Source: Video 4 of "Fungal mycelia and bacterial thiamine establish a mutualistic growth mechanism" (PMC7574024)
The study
The authors co-culture the filamentous fungus Aspergillus nidulans with the rod-shaped bacterium Bacillus subtilis, film them live, and test whether and how the two species affect each other's movement, spread, growth and metabolism.

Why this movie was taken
It is part of the basic description of the co-culture on a minimal-medium agar plate, at the scale of single hyphae and single bacterial cells. No mutant or added treatment is stated for this movie. Two panels show the same field: left, DIC, in which the fungal hyphae are seen (bacteria can also show here); right, green fluorescence from the bacteria, which carry a green fluorescent protein (ZsGreen according to the paper's methods). The green marks the bacterial cells; it is not a reporter of their activity. The fungus is not fluorescently labelled here. About 5 images per second for about 20 s; the printed clock runs from 0 to 19.680, read as seconds. Scale bar 50 µm.

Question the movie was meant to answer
Where are the bacteria relative to the hyphae, and do they change position over these 20 s, and if so how?

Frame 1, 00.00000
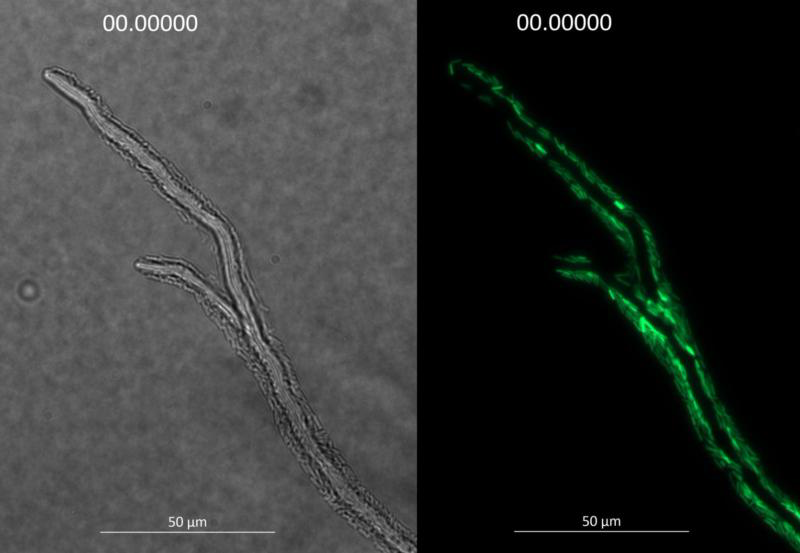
Two partners share this agar surface. The *A. nidulans* hypha is a walled tube that extends only at its tip and branches behind it; *B. subtilis* is a rod that, in liquid, swims with rotating flagella. On agar, a swimmer is limited by water. In other fungus-bacterium pairs, hyphae hold a thin liquid film along their walls that motile bacteria use as a path. This movie asks whether these bacteria move along the hypha, and how. Hyphae typically extend well under a micrometre in 20 s, while swimming rods cover many micrometres per second, so the fungus should act as a nearly fixed track.

At the start, the bacteria already coat the hypha and its shorter branch right up to both tips, while the open agar carries essentially none. The ZsGreen-marked rods line both flanks around an unlabelled core, which places them outside the fungal wall. Most lie with their long axes along the hypha. They form a thin, broken file near the leading tip and a coat several cells deep around the fork and on the older trunk, probably because more liquid collects there or because bacteria have had longer to accumulate. Confinement in a film or attachment to the wall could each give this arrangement; one frame cannot separate them.

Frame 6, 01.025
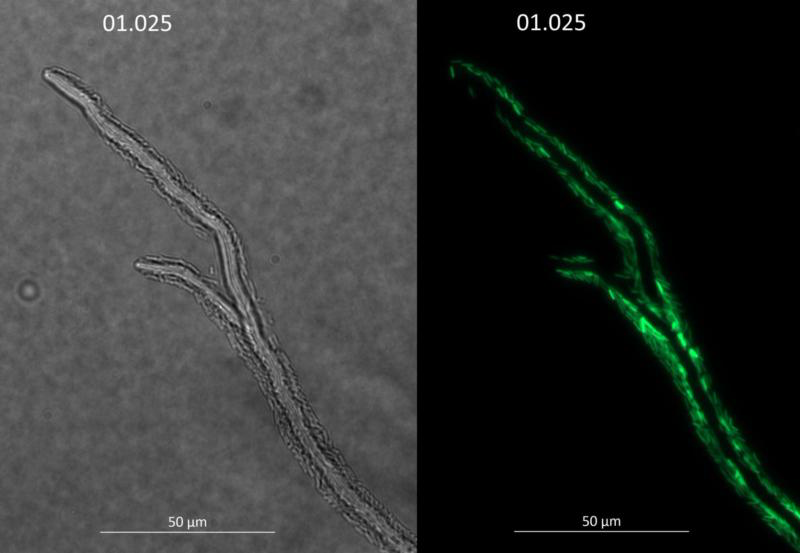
Many of the bacteria are moving, and they stay on the hypha as they do so. Within one second the coat on the trunk just behind the fork is reshuffled: a bright knot of rods at the junction breaks up, other bright rods settle slightly further back along the same flank, and a gap opens on the opposite flank and refills. Single rods also come and go on the inner flank beside the leading tip. Rearrangement within 0.2 s is far too fast for growth or division, and probably too large for Brownian jiggling, so flagellar swimming in a shared film is the likely cause. At the fork, rods are too crowded to give a reliable speed or a net direction.

Other bacteria hold still: the V-shaped pair at the fork, a bright rod at the hyphal bend, most cells on the short branch, and also much of the outer file along the leading hypha, from about 20 µm behind its tip to beyond the bend. They may be wedged or attached. Motion is thus regional, strongest on the trunk, at the fork and on the inner flank. Confinement explains the mobile cells better than attachment does, while both may operate. The hypha itself shows no extension, as expected for a fixed track.

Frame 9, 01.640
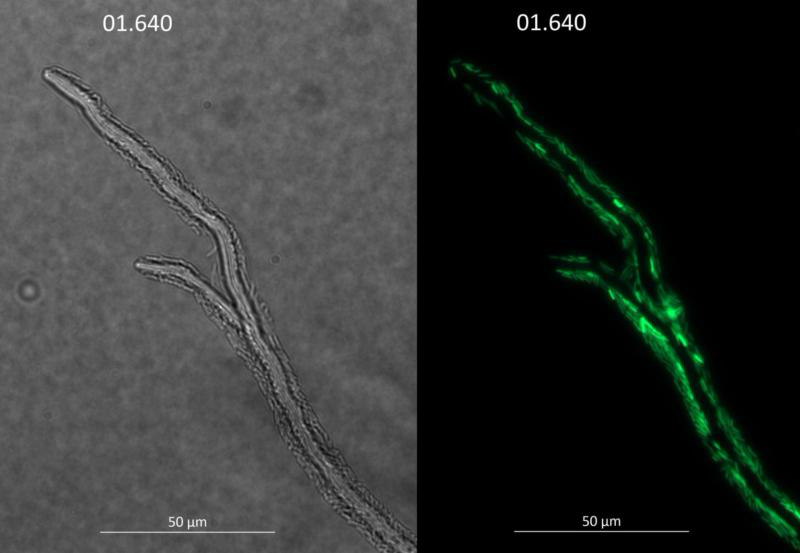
Bacteria now pile up on the outer flank of the fork. Over about 0.6 s, rods that were lined up there gather into a bright knot that bulges slightly from the hypha, with cells overlapping and lying at mixed angles. Growth cannot do this so fast; more rods probably swim in than leave, as in a traffic jam. Slower cells or a deeper pocket of liquid at the junction could cause it. One bright rod does the opposite: if it is one cell, it leaves the fork tipward along the outer flank, covering about 6 µm at roughly 10 µm/s, a clear case of swimming along the wall. Signal also lies across the normally dark hyphal core at the fork, so some rods may be passing over the hypha between flanks, although individual cells cannot be followed across.

On the inner flank near the leading tip, several rods split from the front of the thin file and advance toward the apex, again at around 10 µm/s, and this opens the gap behind them. The V-shaped pair, the rod at the bend and most short-branch cells stay put. The open agar stays empty even beside the knot, which supports confinement to a hypha-bound film.

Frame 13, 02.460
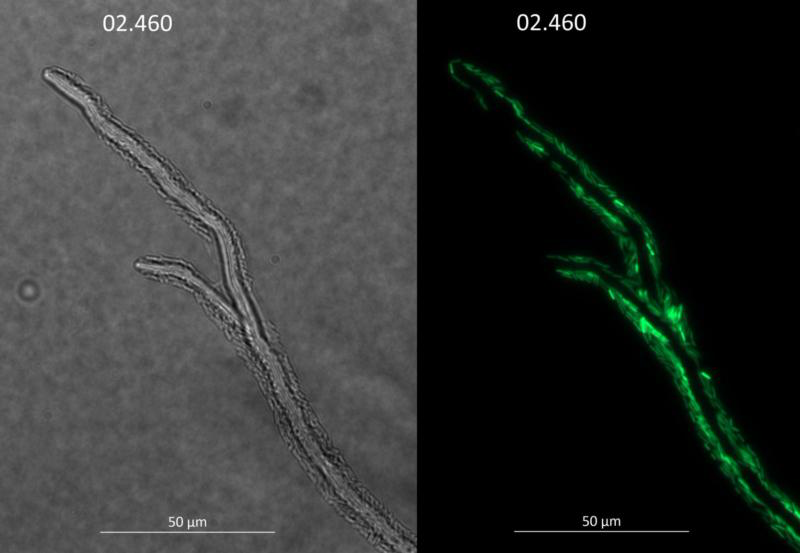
The bacteria now fill the angle between the two hyphae. Over about 0.8 s, rods enter the crotch, briefly lie crosswise there and end as a coat along the inner side of the main hypha. Both walls probably hold a wedge of liquid here, wide enough for rods to turn in. ZsGreen signal also spans the hyphal base between crotch and outer knot partway through, so some rods may cross over the hypha, though none can be followed all the way.

The bright rod that left the fork tipward stops at the outer bend by about 2.05 s and then sits there. If it is one cell, a swimmer has become a stationary cell within a fraction of a second, so the two behaviours need not belong to separate populations.

The knot persists but its rods keep changing angle, so it looks like a congested site with moving cells. Just behind it the outer file thins, and a bright rod there, if one cell, shifts about 5 µm back along the trunk, then pauses. A gap on the opposite flank of the trunk closes, so traffic is local rearrangement with no clear net direction. The V-shaped pair still holds, and the agar stays empty.

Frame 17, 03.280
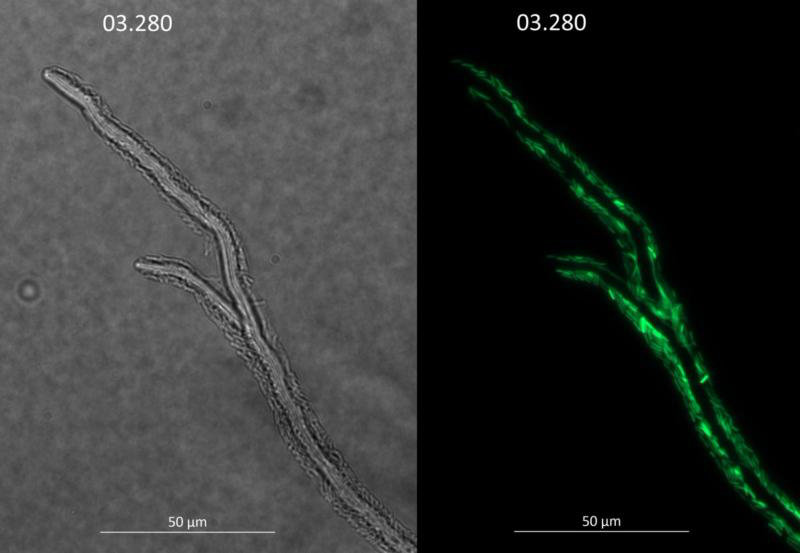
The jam at the fork clears, which supports reading it as congestion of swimming cells rather than a fixed clump. The knot holds through most of this interval, with its rods changing angle. It then collapses within about 0.2 s, leaving cells mostly aligned along the flank. Its tipward side draws out into a long thin streak reaching toward the bend, probably a rod leaving forward fast enough to blur. Others probably leave backward, since the file just behind gains cells.

The bright rod on the trunk flank behind stays in place while turning through roughly a right angle in about 0.6 s, ending across the hyphal axis. It may be pivoting on an attached pole or flagellum, or being pushed round by neighbours; such a turn shows that holding position need not mean being immobile.

At the leading tip, the rods on the inner side of the apex move back along the inner flank and fill the gap behind. If the leading signal is one cell, it covers roughly 9-10 µm in about 0.6 s. These are the rods that had gone toward the apex shortly before, so cells visit the apex and leave it again; it is not a trap. The V-shaped pair stays put, and the agar remains empty.

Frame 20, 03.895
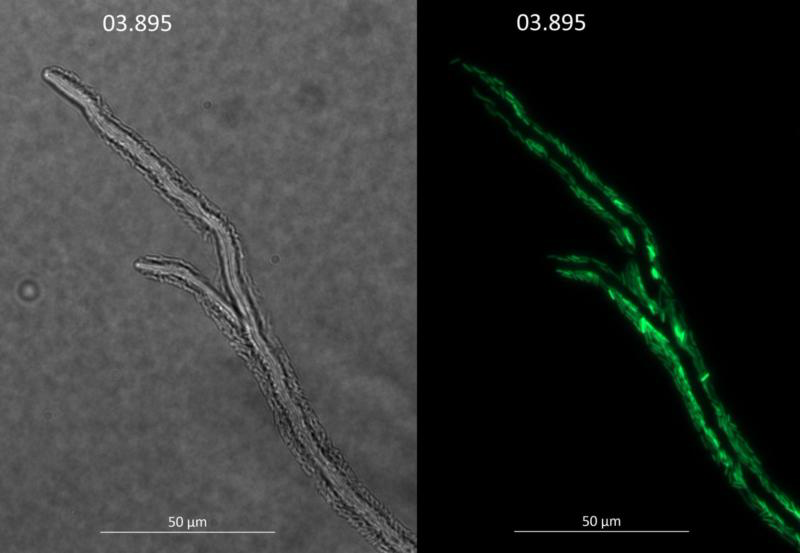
The fork congests again, so its clearing was brief: within about 0.2 s a compact bright knot has gathered on the outer flank, roughly 5 µm further back, and it persists while its rods change angle. Repeated gathering and dispersal fits swimmers slowed at a junction better than a stable clump. The streak that left the old knot tipward resolves by 3.5 s into a bright rod about 5 µm nearer the bend, a jump that implies some 20 µm/s if it is one cell. It then stops just behind the stationary rod at the outer bend. The crosswise rod on the trunk keeps its place and angle, perhaps because one pole is held or neighbours pin it, and so may narrow the path there.

On the inner side, the continuous coat breaks. A gap of several micrometres opens just below the bend, while rods gather side by side in the crotch, probably in its wider wedge of liquid. Some likely moved down from the gap, though others may have swum up toward the bend.

In DIC, a few rods splay outward at the inner bend and then lie back instead of leaving. Surface tension at the film's edge probably keeps them in. The V-shaped pair remains still.

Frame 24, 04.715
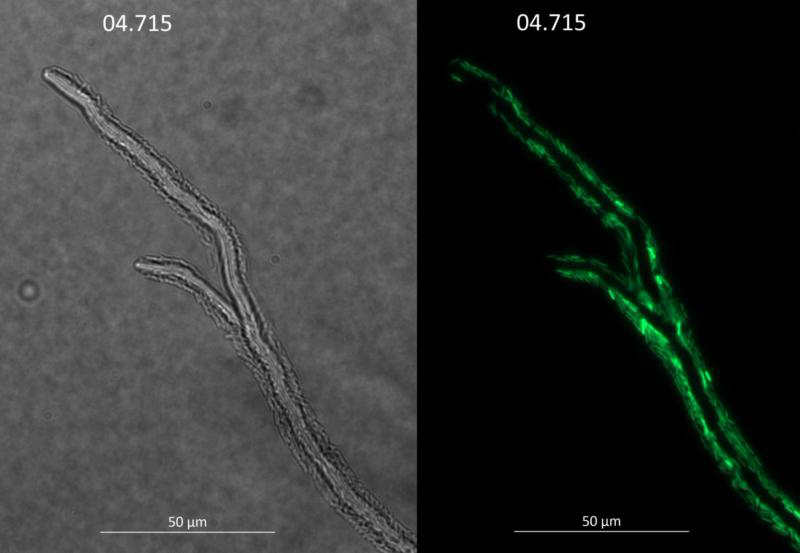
A rod beside the leading tip can now be followed, and it fits swimming along the hyphal film. If it is one cell, it leaves the front of the flank file and travels toward the apex, covering roughly 4-5 µm in 0.6 s, about 7 µm/s. In liquid, *B. subtilis* often swims at 10-30 µm/s, so drag from the thin film may slow it. It leaves a gap of about 10 µm behind it.

The crosswise rod on the outer trunk swings back along the flank within about 0.4 s without changing place. This favours a tethered or pinned cell with a free end over one permanently blocking the path.

The fork again clears: the knot splits and spreads into a thinner file. On the inner side, rods refill the gap below the bend within about 0.4 s. ZsGreen signal briefly bridges crotch and outer flank, then fades, which again suggests crossing over the hypha. The V-shaped pair holds, and the agar stays empty.

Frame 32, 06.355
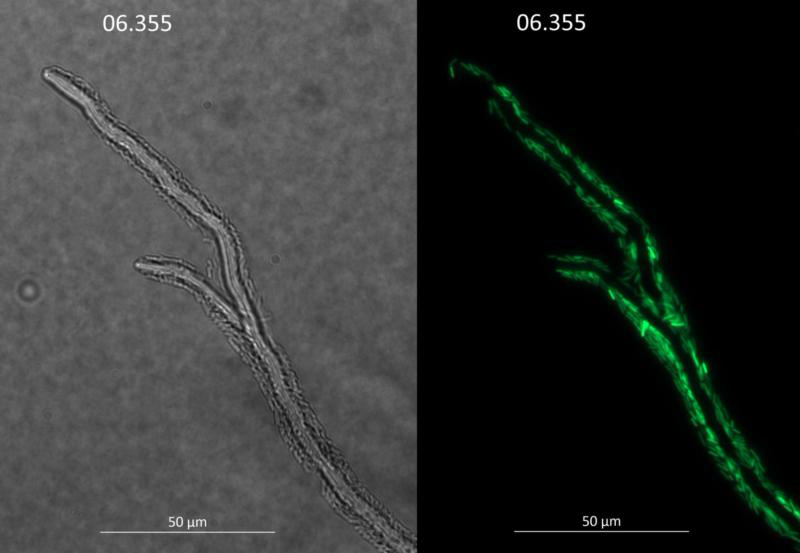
The fork congests a third time, and this jam lasts longer than the last. Within 0.2 s the thin outer file becomes a tangle of rods lying at many angles. It keeps rearranging for about 1.6 s and ends with bright rods nearly crosswise to the hypha, while the outer file just behind is sparse. Swimmers reaching a widened pocket of film probably lose their alignment and get in each other's way. ZsGreen signal again links crotch and outer flank across the hyphal base, consistent with crossing but still not traceable.

The bright rod on the outer trunk does not stay put: from about 5 s it creeps some 3 µm toward the fork, so any tether or pinning was temporary.

On the inner side, the coat below the bend thins, refills and loosens again. Rods there end up turned out into the angle, visible in DIC too, yet none escapes.

At the leading tip, a rod, probably the one that swam forward, now curves round the apex and stays about a second. The gap behind it remains open, so the apex can also hold cells for a time. Of the V-shaped pair, the steeper rod holds its place, while the other can no longer be told from its neighbours.

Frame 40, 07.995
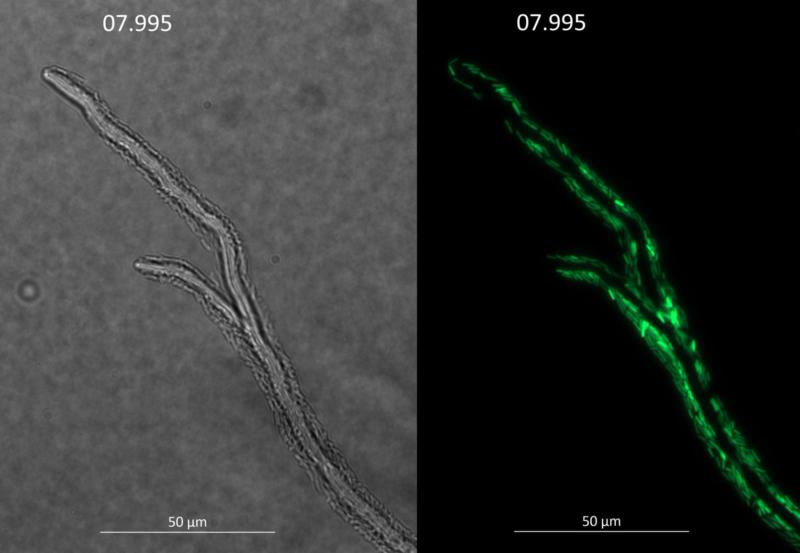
The fork stays jammed, but the jam turns over, and it is now supplied from both sides. The crosswise rods fan apart, many turn back along the flank, and from about 7.4 s bright cells gather again into a compact knot, slightly nearer the leading tip. On the tip side, a bright rod that had been sitting just ahead of the fork runs back into it, covering about 7 µm in 0.6 s (roughly 11 µm/s) if it is one cell. On the trunk side, the outer rod keeps creeping toward the fork and speeds up, covering about 7 µm in 1.6 s. Neighbours seem to advance with it, leaving a gap of roughly 5 µm in the file. A junction fed from two directions would jam readily.

Below the bend, rods loop out into the angle, then lie back along the hypha, again probably held by the film's edge. Near the leading tip, the inner file splits at about 6.6 s: its front rods run forward and join the rod at the apex, while its rear rods fall back, so a new gap opens between them. The steep bright rod at the fork's opposite flank holds, and the agar stays empty.

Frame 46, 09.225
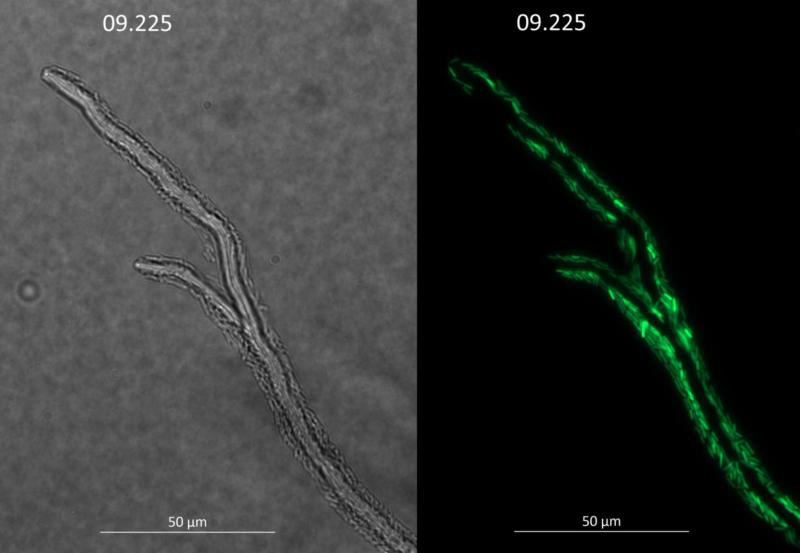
The bacteria relieve the jam at the fork and re-form a file on the trunk behind it. The compact knot holds for about 0.2 s, then stretches along the outer flank into smaller groups; by the end a few rods again lie crosswise at the fork. If it is one cell, the bright outer trunk rod creeps about 4 µm farther forward and reaches the rear of this group. The gap behind it closes within about a second, probably as followers swim up, consistent with local forward supply.

Below the inner bend, the outward-looping rods now gather side by side into a small raft, also visible in DIC. It keeps changing shape and ends roughly lengthwise beside the hypha, with a gap at the bend above it. Liquid in this angle probably gives the rods room to turn and bunch, while the film's edge still holds them: none enters the open agar. Rods also fan across the crotch. The steep bright rod on the fork's opposite flank holds, and the inner gap behind the leading tip persists.

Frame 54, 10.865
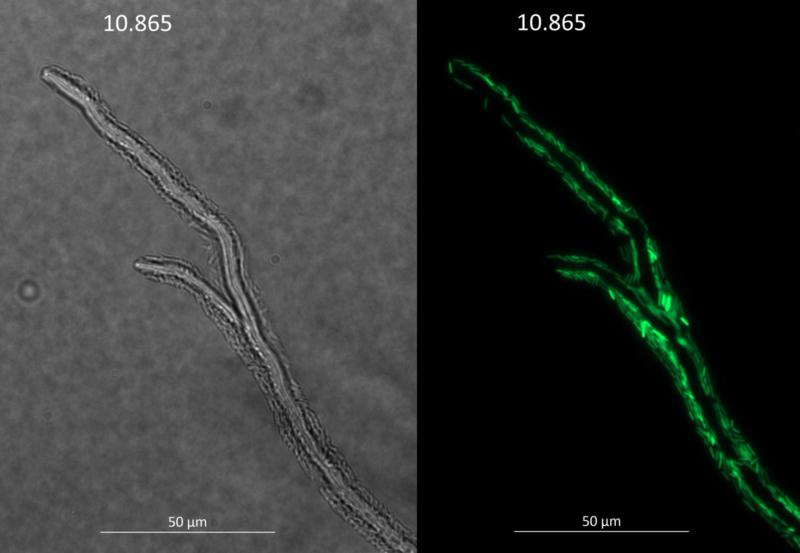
The relief at the fork is brief: the bacteria jam again within about 0.2 s, and this time the jam sorts itself into order. Rods tangle and lie crosswise, with ZsGreen signal linking crotch and outer flank across the hyphal base, again suggesting passage over the hypha. By 10.66 s, several bright rods lie side by side along the outer flank and hold that arrangement to the end. Crowded rods probably align by bumping against one another and the wall, so a jam need not be disordered.

Behind it, the outer file thins and gaps open, while farther back rods bunch at mixed angles. Forward supply therefore seems intermittent. A bright rod, perhaps the earlier trunk rod, halts at the rear of the jam, tilted outward.

Below the bend, the raft loosens into a thin file along the inner wall, with some rods now at the bend: a temporary grouping. Near the leading tip, a rod at the rear of the group behind the apex splays out, detaches and backs a few micrometres into the inner gap, where it turns across the film. This stretch therefore remains accessible, here from the tip side. The steep bright rod at the fork holds; the agar stays empty.

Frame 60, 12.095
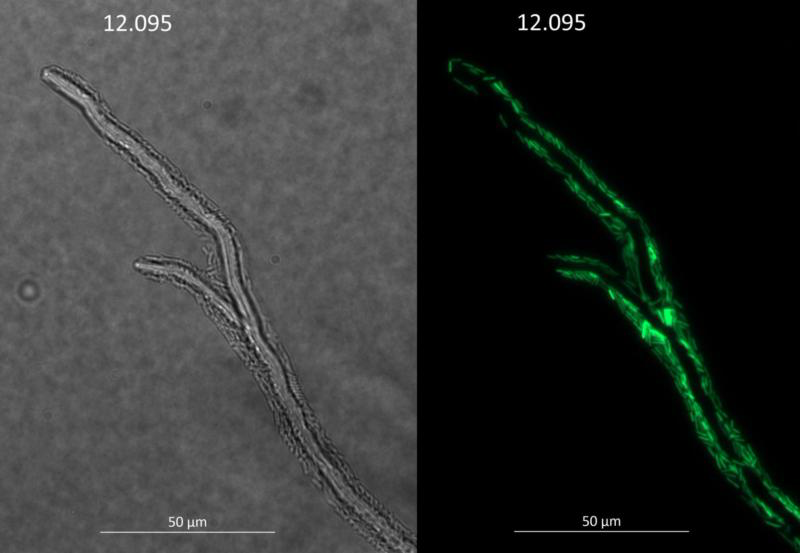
The bacteria undo and then rebuild the ordered jam at the fork, so side-by-side packing looks like a recurring, temporary state rather than the start of fixed attachment. The aligned rods fan apart by about 11.3 s, stay splayed for roughly 0.6 s, then close into a compact block about 4 µm farther back along the outer flank. Meanwhile the tilted bright rod behind them realigns, turns outward again and is lost among its neighbours. The sparse trunk file becomes nearly continuous by 11.9 s, either from followers swimming forward or from cells leaving the jam; no rod shows which.

In the crotch, the coat along the base of the short branch thins, while rods gather crosswise at the inner bend, also visible in DIC. Some probably moved up the inner wall. Farther back, ZsGreen signal repeatedly spans the trunk, suggesting a second crossing site.

Near the leading tip, the lone rod turns back along the film and by about 11.5 s has rejoined the group behind the apex. It made a short excursion of a few micrometres and reversed, leaving the gap behind it open. The steep bright rod at the fork holds, and the agar stays empty.

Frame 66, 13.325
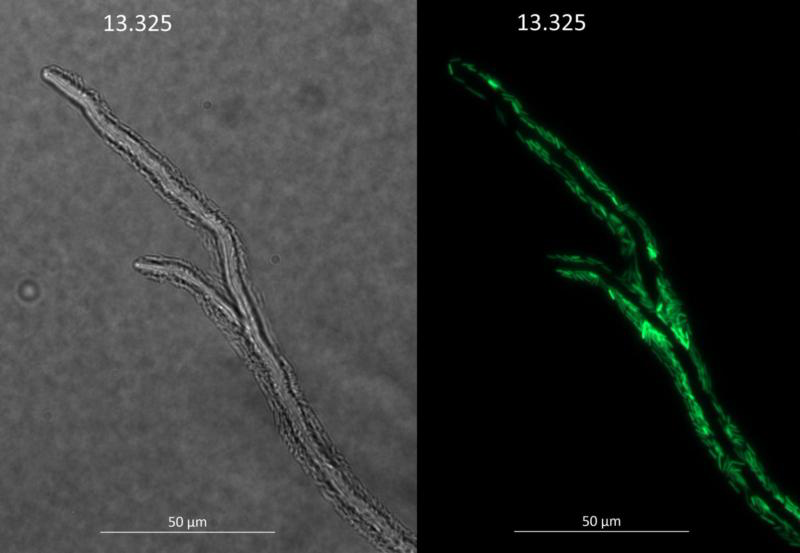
The bacteria dissolve the compact block at the fork, then build a broader jam that draws the nearby outer flank thin. The block stretches into a lengthwise file by 12.3-12.5 s. From about 12.7 s rods gather again, first tangled, then combed mostly lengthwise into a wedge about 15 µm long that bulges from the hypha and narrows toward the trunk. Behind it the trunk file thins to a few rods, and a short gap opens ahead of it, so cells probably swam in from both sides, though none can be followed. The bright rod that parked on the outer bend at about 2 s stays put just ahead, so not every cell there joins.

In the angle, rods that stood out from the inner bend lie back, while the coat at the base of the short branch refills, probably with some of the same cells moving down. Farther back, the signal spanning the trunk weakens by about 13.1 s, but a rod juts across the dark core again at the end, so rods there come and go. The inner gap behind the leading tip persists, the steep bright rod at the fork holds, and the agar stays empty.

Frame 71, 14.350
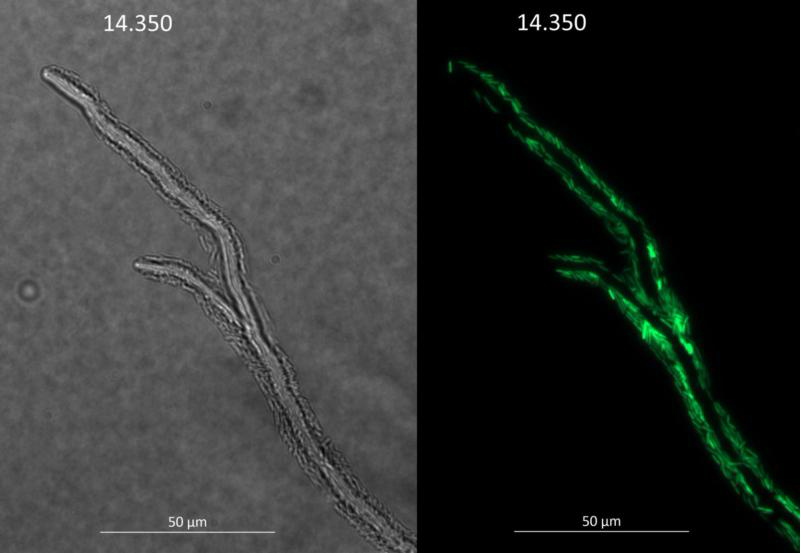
The bacteria thin out the broad wedge at the fork without fully clearing it. Rods inside it first tangle, then align lengthwise by about 13.7 s. Its front then draws out into a thin file that refills the gap toward the outer bend, leaving a smaller, tangled knot. Some cells probably left forward, though none can be followed. In DIC, a few rods briefly stick out from this flank and lie back within about 0.2 s, again fitting retention at the film's edge. A bright rod at the wedge's rear barely moves as the crowd shrinks away from it, so residents and travellers share the film.

Farther back on the trunk, a rod-shaped signal lies across the core for about a second, again marking a possible crossing site, though it is not followed to the far side.

The crotch coat thins to a file, while rods splay at the inner bend. Near the leading tip, the inner-flank rods behind the apex run back: the front of the group shifts about 8 µm, mostly within 0.4 s. This closes the old gap behind them and opens a new one in front, next to the apex, so the sparse stretch is made by cells moving away, not by a place they cannot enter. The steep bright rod at the fork holds, and the agar stays empty.

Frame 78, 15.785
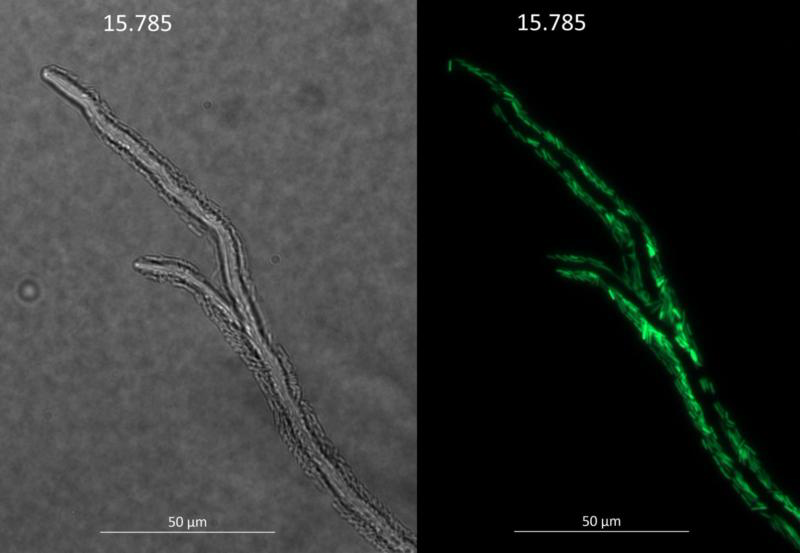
The bacteria first jam again at the fork, then draw the jam out backward along the trunk. Rods in the outer knot briefly align, splay, and by about 15.2 s lie at many angles, some crosswise; over the next 0.6 s they comb lengthwise into a narrower, longer file. The bright rod at its rear, nearly a resident until now, starts to slip back from about 15 s, covering some 2.5 µm in 0.8 s. If it is one cell, weak swimming, pressure from the rods behind it or flow in the film could drive this. The trunk file beyond breaks into small groups, so the gaps travel too, without a clear net direction.

In the angle, rods at the inner bend arch outward into a loop, splay again, then lie back along the wall, once more probably held by the film's edge. Near the leading tip, the inner rods that ran back join the file behind them into one, leaving the flank next to the apex empty, while a rod at the apex holds. The trunk core is clear again, the steep bright rod at the fork holds, and the agar stays empty.

